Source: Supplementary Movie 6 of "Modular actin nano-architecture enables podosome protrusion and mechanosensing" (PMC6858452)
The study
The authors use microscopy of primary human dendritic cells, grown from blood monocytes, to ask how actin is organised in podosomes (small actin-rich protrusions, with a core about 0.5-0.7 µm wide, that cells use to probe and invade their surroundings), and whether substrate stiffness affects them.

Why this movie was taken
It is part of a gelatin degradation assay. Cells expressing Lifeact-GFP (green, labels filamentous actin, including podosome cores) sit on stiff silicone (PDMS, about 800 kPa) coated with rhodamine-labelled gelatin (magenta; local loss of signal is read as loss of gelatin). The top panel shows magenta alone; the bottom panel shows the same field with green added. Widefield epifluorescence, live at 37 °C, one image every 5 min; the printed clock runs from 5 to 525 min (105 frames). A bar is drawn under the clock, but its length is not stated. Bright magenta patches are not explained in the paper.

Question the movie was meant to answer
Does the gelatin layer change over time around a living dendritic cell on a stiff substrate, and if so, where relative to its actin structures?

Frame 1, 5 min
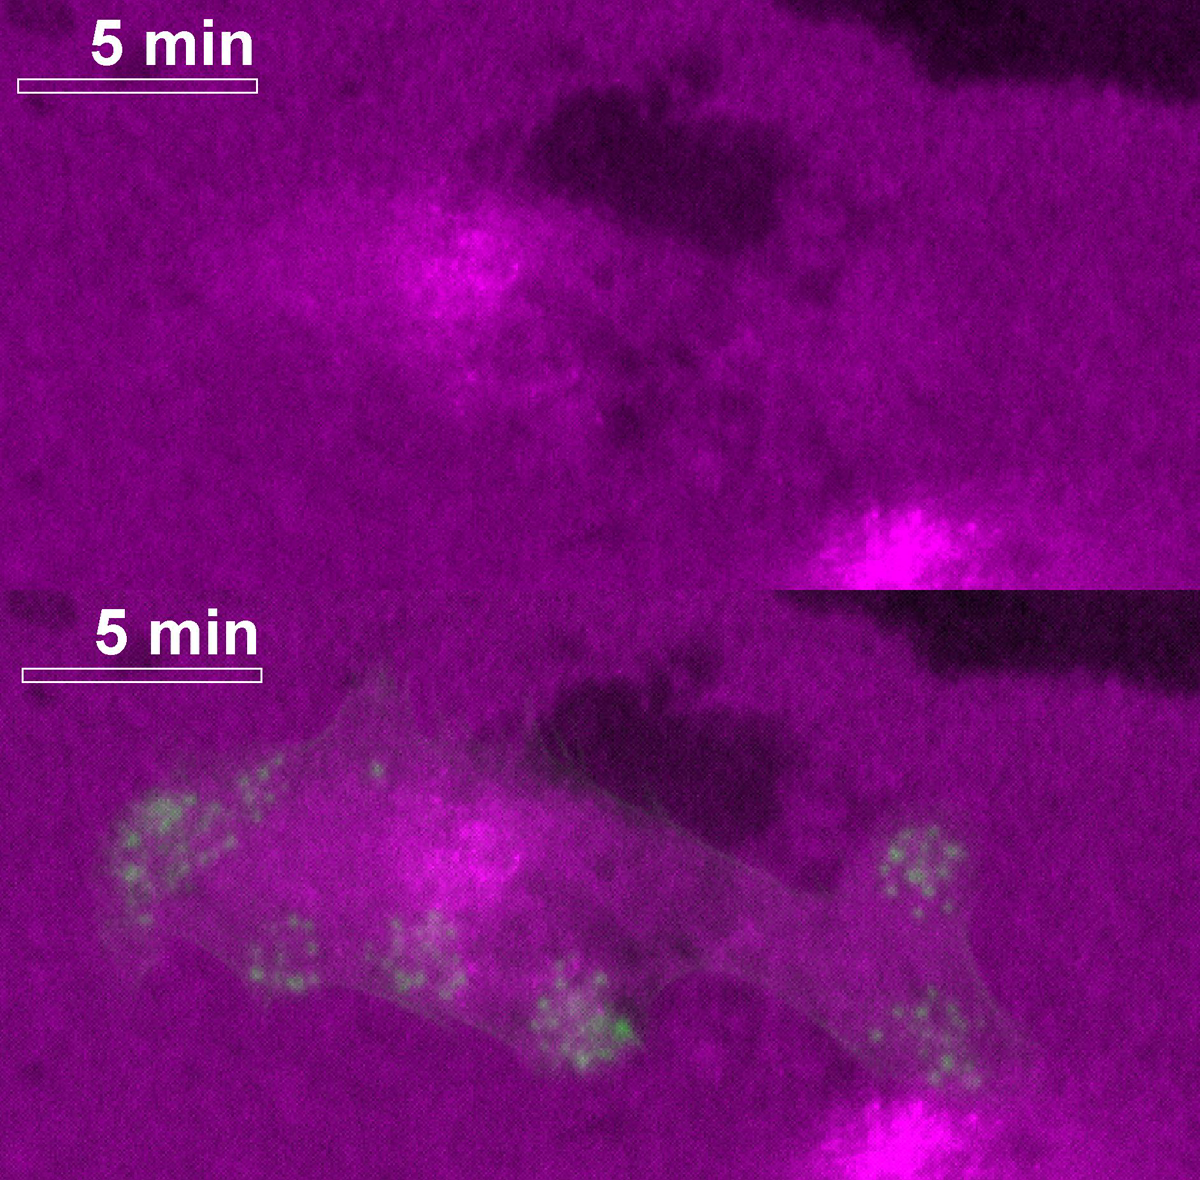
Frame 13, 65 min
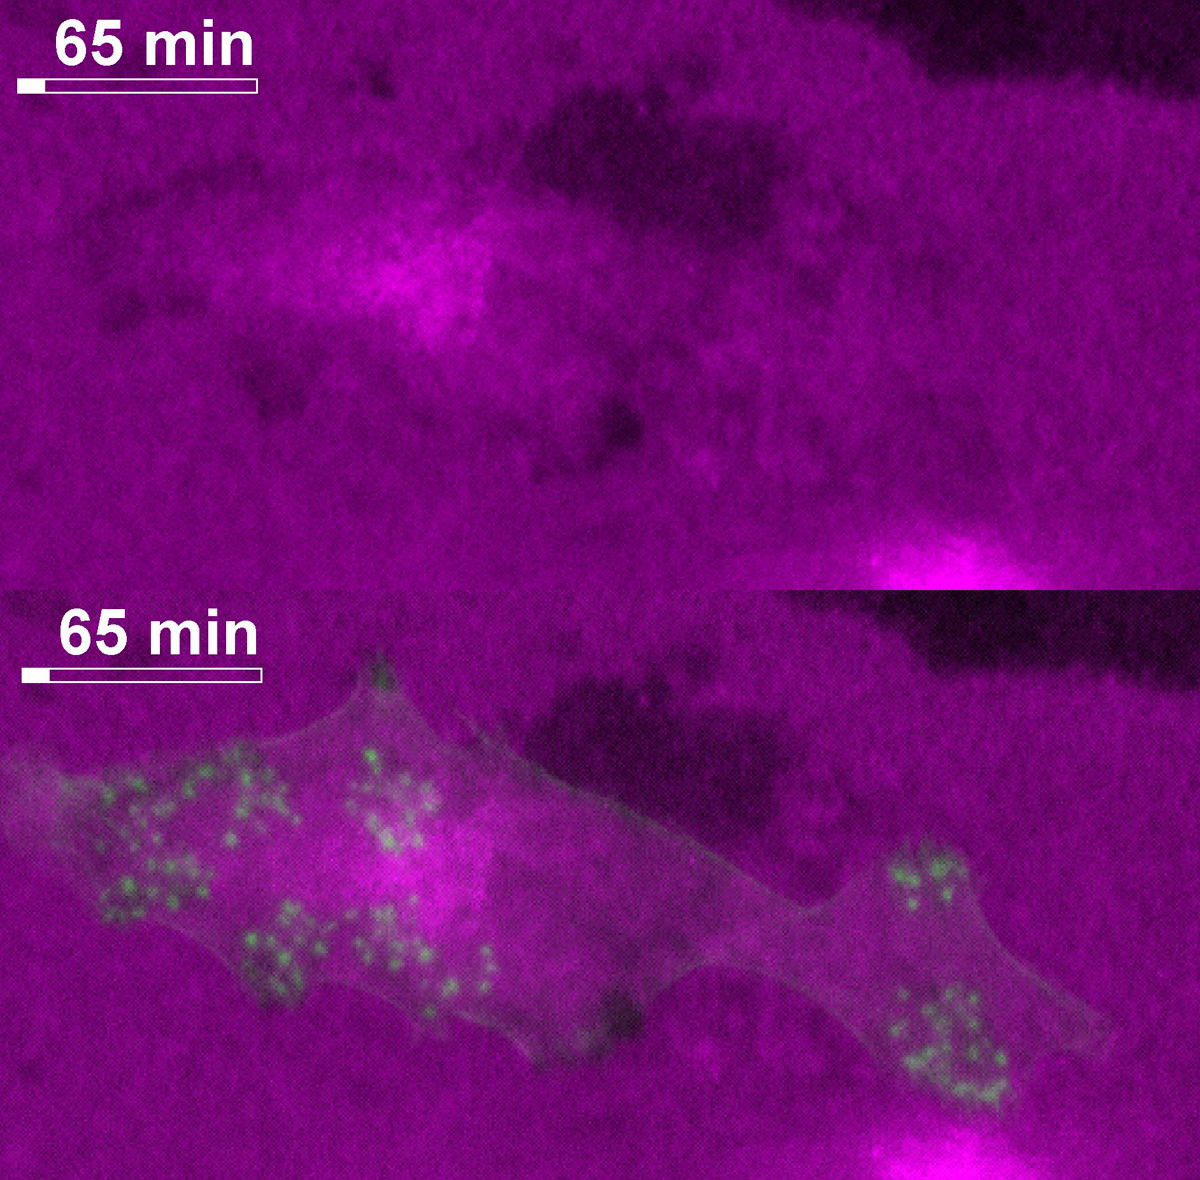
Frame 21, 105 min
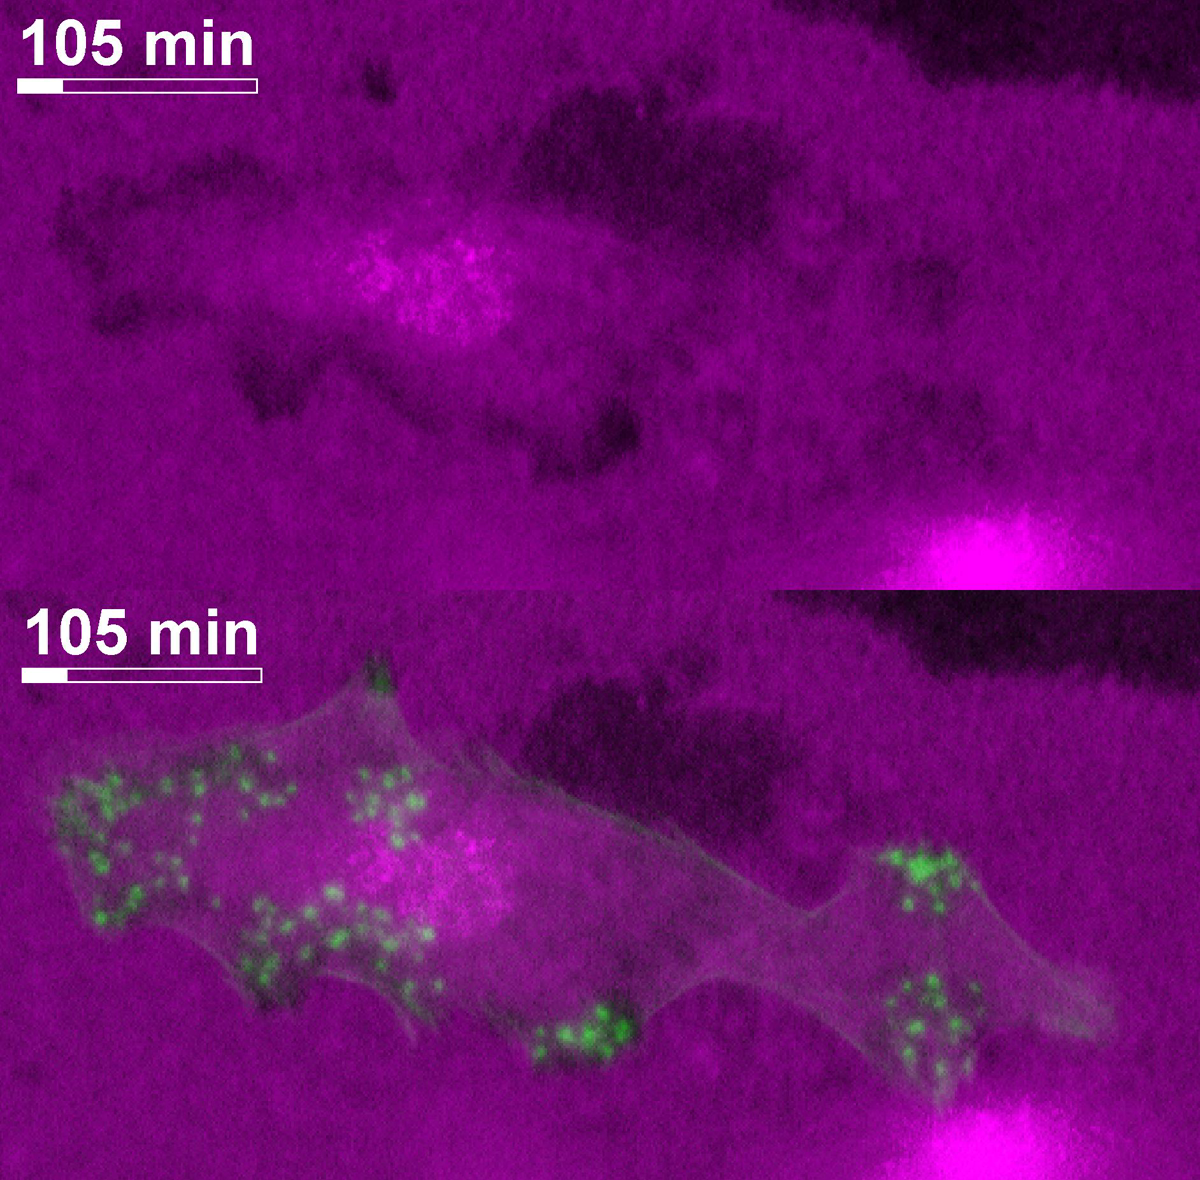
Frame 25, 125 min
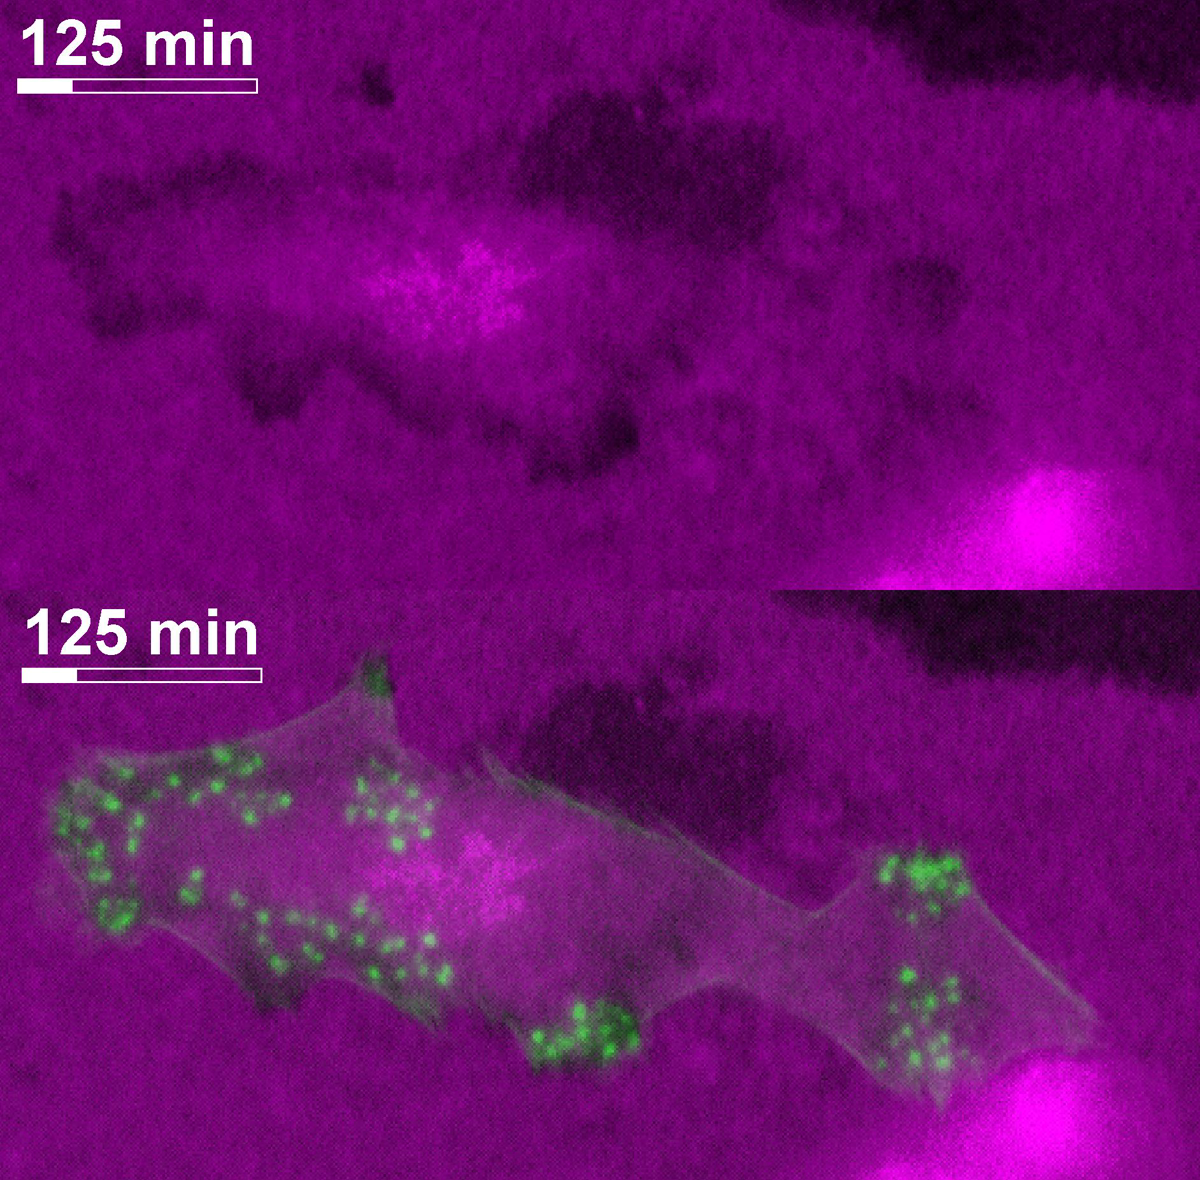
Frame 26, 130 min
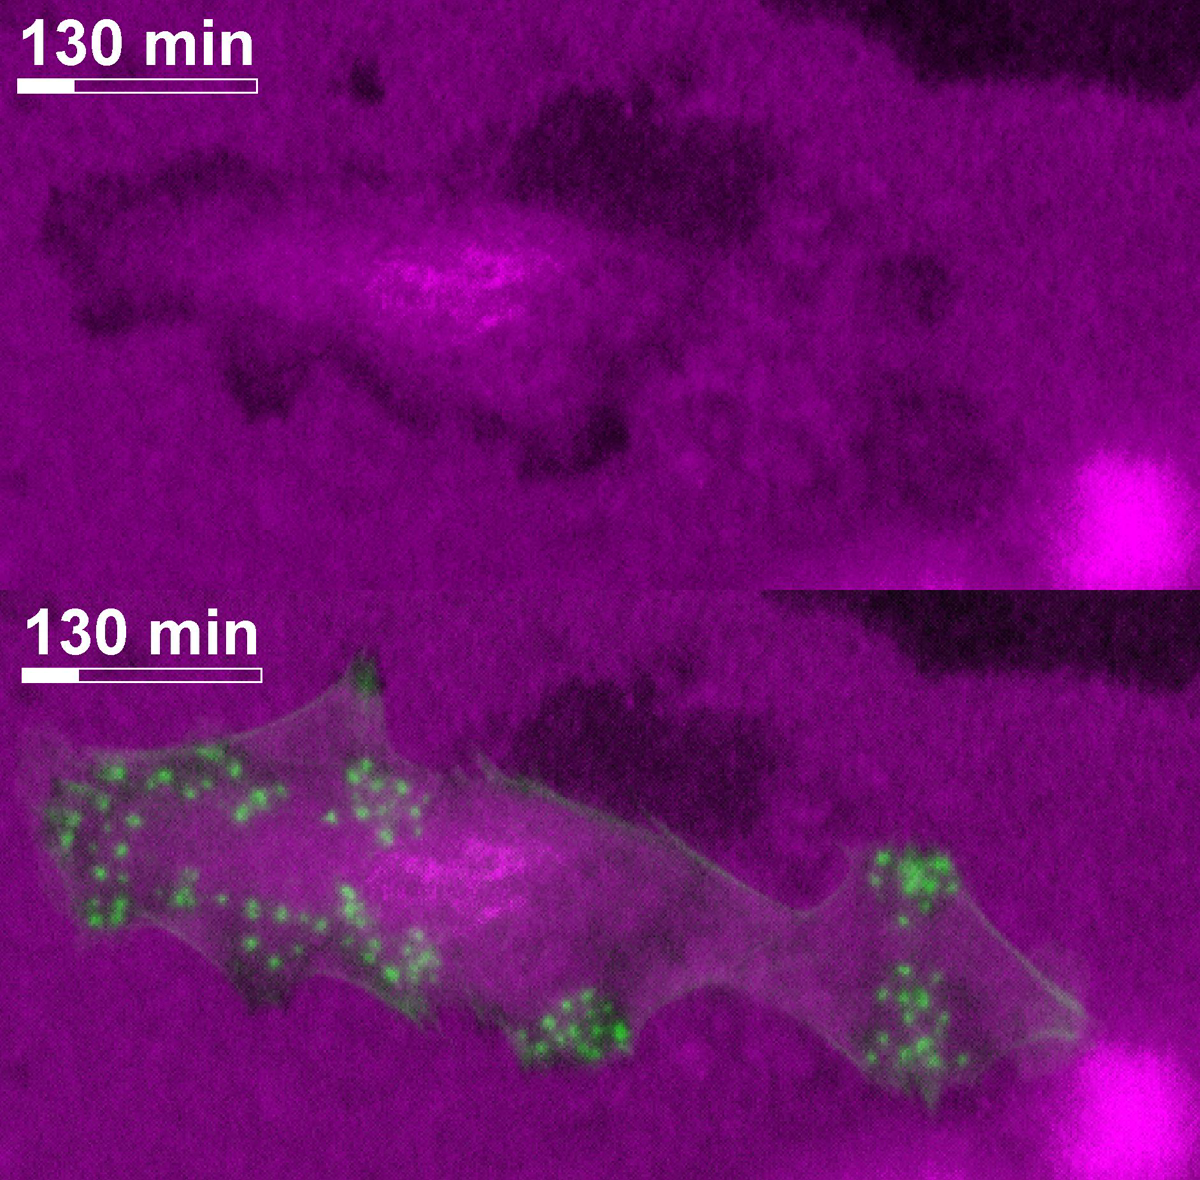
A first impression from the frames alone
The two deepest compact holes start beside dense, non-core actin rather than beneath a resolved podosome cluster. Seen: the tip carries a compact Lifeact spot with no resolved cores, and its gelatin falls to about half the open coat by 105 min (note 2). The lower-margin hole deepens at the cluster edge where actin is dense and streaked, and keeps deepening from 45 min, when no cores remain there. Typical multi-core clusters give shallower, later loss over the same period. Known: focal adhesions degrade gelatin in retinal pigment epithelial cells (PMC6706427). Inference: dendritic cells may have a second marginal structure that removes gelatin faster per area than podosome clusters. It could be a focal-adhesion-like plaque, an actin spot loaded with protease, or a traction point that tears the coat. Unresolved, tightly packed podosomes remain possible.

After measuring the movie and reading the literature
Gelatin vanishes at a core-free actin tip
In one dendritic cell, the gelatin coat disappears at one pointed tip, and for about half an hour at one edge site, under fuzzy or streaky actin with no bright podosome cores; the loss there is early and deep but not faster than under the best podosome clusters near the edge, and the paper's referee and authors already noted loss at focal adhesions.

A dendritic cell on stiff, gelatin-coated silicone digs holes in the coat while it is watched. The first reader proposed that the two deepest holes start beside dense actin that is not podosome cores, and that a second marginal structure removes gelatin faster than podosomes do. Speed could be tested and failed; identity could not, since this movie has no vinculin or protease channel. All counts below come from one cell.

One of the two holes fits. At the pointed tip, actin is a fuzzy, streaked fan with no bright round cores in 5-125 min, and its peak contrast is usually about half that of a typical core; dim cores are not excluded. Coat remaining falls from 0.88 to 0.28 by 105 min and 0.22 by 125 min, while open coat stays flat. The fall is early and the hole is among the two deepest, as claimed.

The second does not. The pit is already there in frame 1, at 0.59, beneath a podosome cluster. The cores then dissolve, and in frames 8-14 only weak streaked edge actin remains. The pit still deepens, from 0.43 to 0.17 between frames 7 and 15, and a lip beside it opens. Cores return at frame 15. So loss without bright cores is seen, at a mixed site.

Greater speed is not supported. Over frames 7-15 the tip and lip lose 0.44 per hour; a podosome-occupied bump at the margin loses 0.57 and the rear upper cluster 0.46. Over frames 1-25 the tip and bump tie at 0.36. Coreless dense edge actin as a whole loses less than core-rich edge zones in 3 of 3 intervals. Inner clusters look shallow partly because the cell's own rhodamine glow lies over them: one starts at 1.38 times open coat.

The likely explanation is a focal-adhesion-like plaque at the tip that removes gelatin about as well as edge podosomes. Movie 2 shows core-free vinculin plaques in another cell on stiff silicone, but no movie pairs vinculin with gelatin. Leftover protease, unresolved cores and peeling remain open.

The source already holds the idea. A referee wrote that the strongest loss lies under focal adhesions, citing the figure that shows this cell, and the authors added a Discussion sentence; Supplementary Fig 15a shows the same holes. Retinal pigment cells do this by MMP14; HeLa adhesions did not, and macrophage-like cells switched to adhesions degraded less. One small lead is left: coat loss continuing for about half an hour after the bright cores have gone, once.

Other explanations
1. Optical masking makes inner clusters look shallower (0.6 for the inner-outer contrast; it does not make the tip hole). For: the top-mid cluster starts at 1.38 of open coat from the cell's rhodamine glow; the rear lower cluster lies near a bright moving patch; at the end its deepest point reads about 0. Against: its mean at the end is still 0.36, and later digestion adds to final depth.
2. Podosomes unresolved or missed between frames (0.3 for the tip). For: its peak contrast overlaps the dimmer cores, and a low threshold flags it. Against: nothing bright in the sampled frames while neighbouring cores resolve clearly.
3. Protease left by the earlier cluster keeps working (0.3 for the lower pit, not the tip). For: deepening continues directly after core loss. Against: a new lip follows the streaked edge.
4. Mechanical tearing or peeling (0.2). For: a pointed tip with actin streaks suggests traction. Against: gradual fall, no folded material seen. Untested.
5. Drift, bleaching or splice artefact (below 0.05): drift corrected, open coat flat, hole moves with the substrate.

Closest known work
Nearest: PMC6858452 (source; opened), same cell and same reading by referee and in one Discussion sentence; left over are only the kinetics of this one cell. PMC6706427 (opened): retinal pigment epithelial cells lose gelatin in peripheral oblong spots at vinculin-positive adhesions, needing MMP14; same kind of site, different cell, with molecular proof absent here. PMC5828207 (opened): acknowledges published degradation at focal adhesions, but finds none in HeLa, only at invadopodia; a caution. PMC6915307 (opened): THP-1 macrophage-like cells switched from podosomes to focal adhesions degrade less matrix; against adhesions being the stronger degraders in myeloid cells. Wang & McNiven 2012 was not found as an open paper; known only through the papers above.

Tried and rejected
First drift estimates by phase correlation disagreed, probably misled by the moving bright patch and image borders; replaced by template matching. First regions of interest missed several holes and uncorrected traces jump at frame 26; not used for rates. A low-threshold core detector marks dense spots and edges as cores, so amplitude was compared in a check. Tested and rejected: that coreless dense edge actin generally loses coat faster than podosome zones. In 3 of 3 intervals it loses less (0.057 against 0.111, 0.087 against 0.210, 0.041 against 0.156 for core-rich edge zones), though more than coreless dim areas (0.017-0.030). Across cell pixels loss follows core occupancy (rank correlation 0.59), not mean edge distance (-0.02). That average pools many edges, so it does not exclude a special tip. No significance tests were made: sites within one cell are not independent.

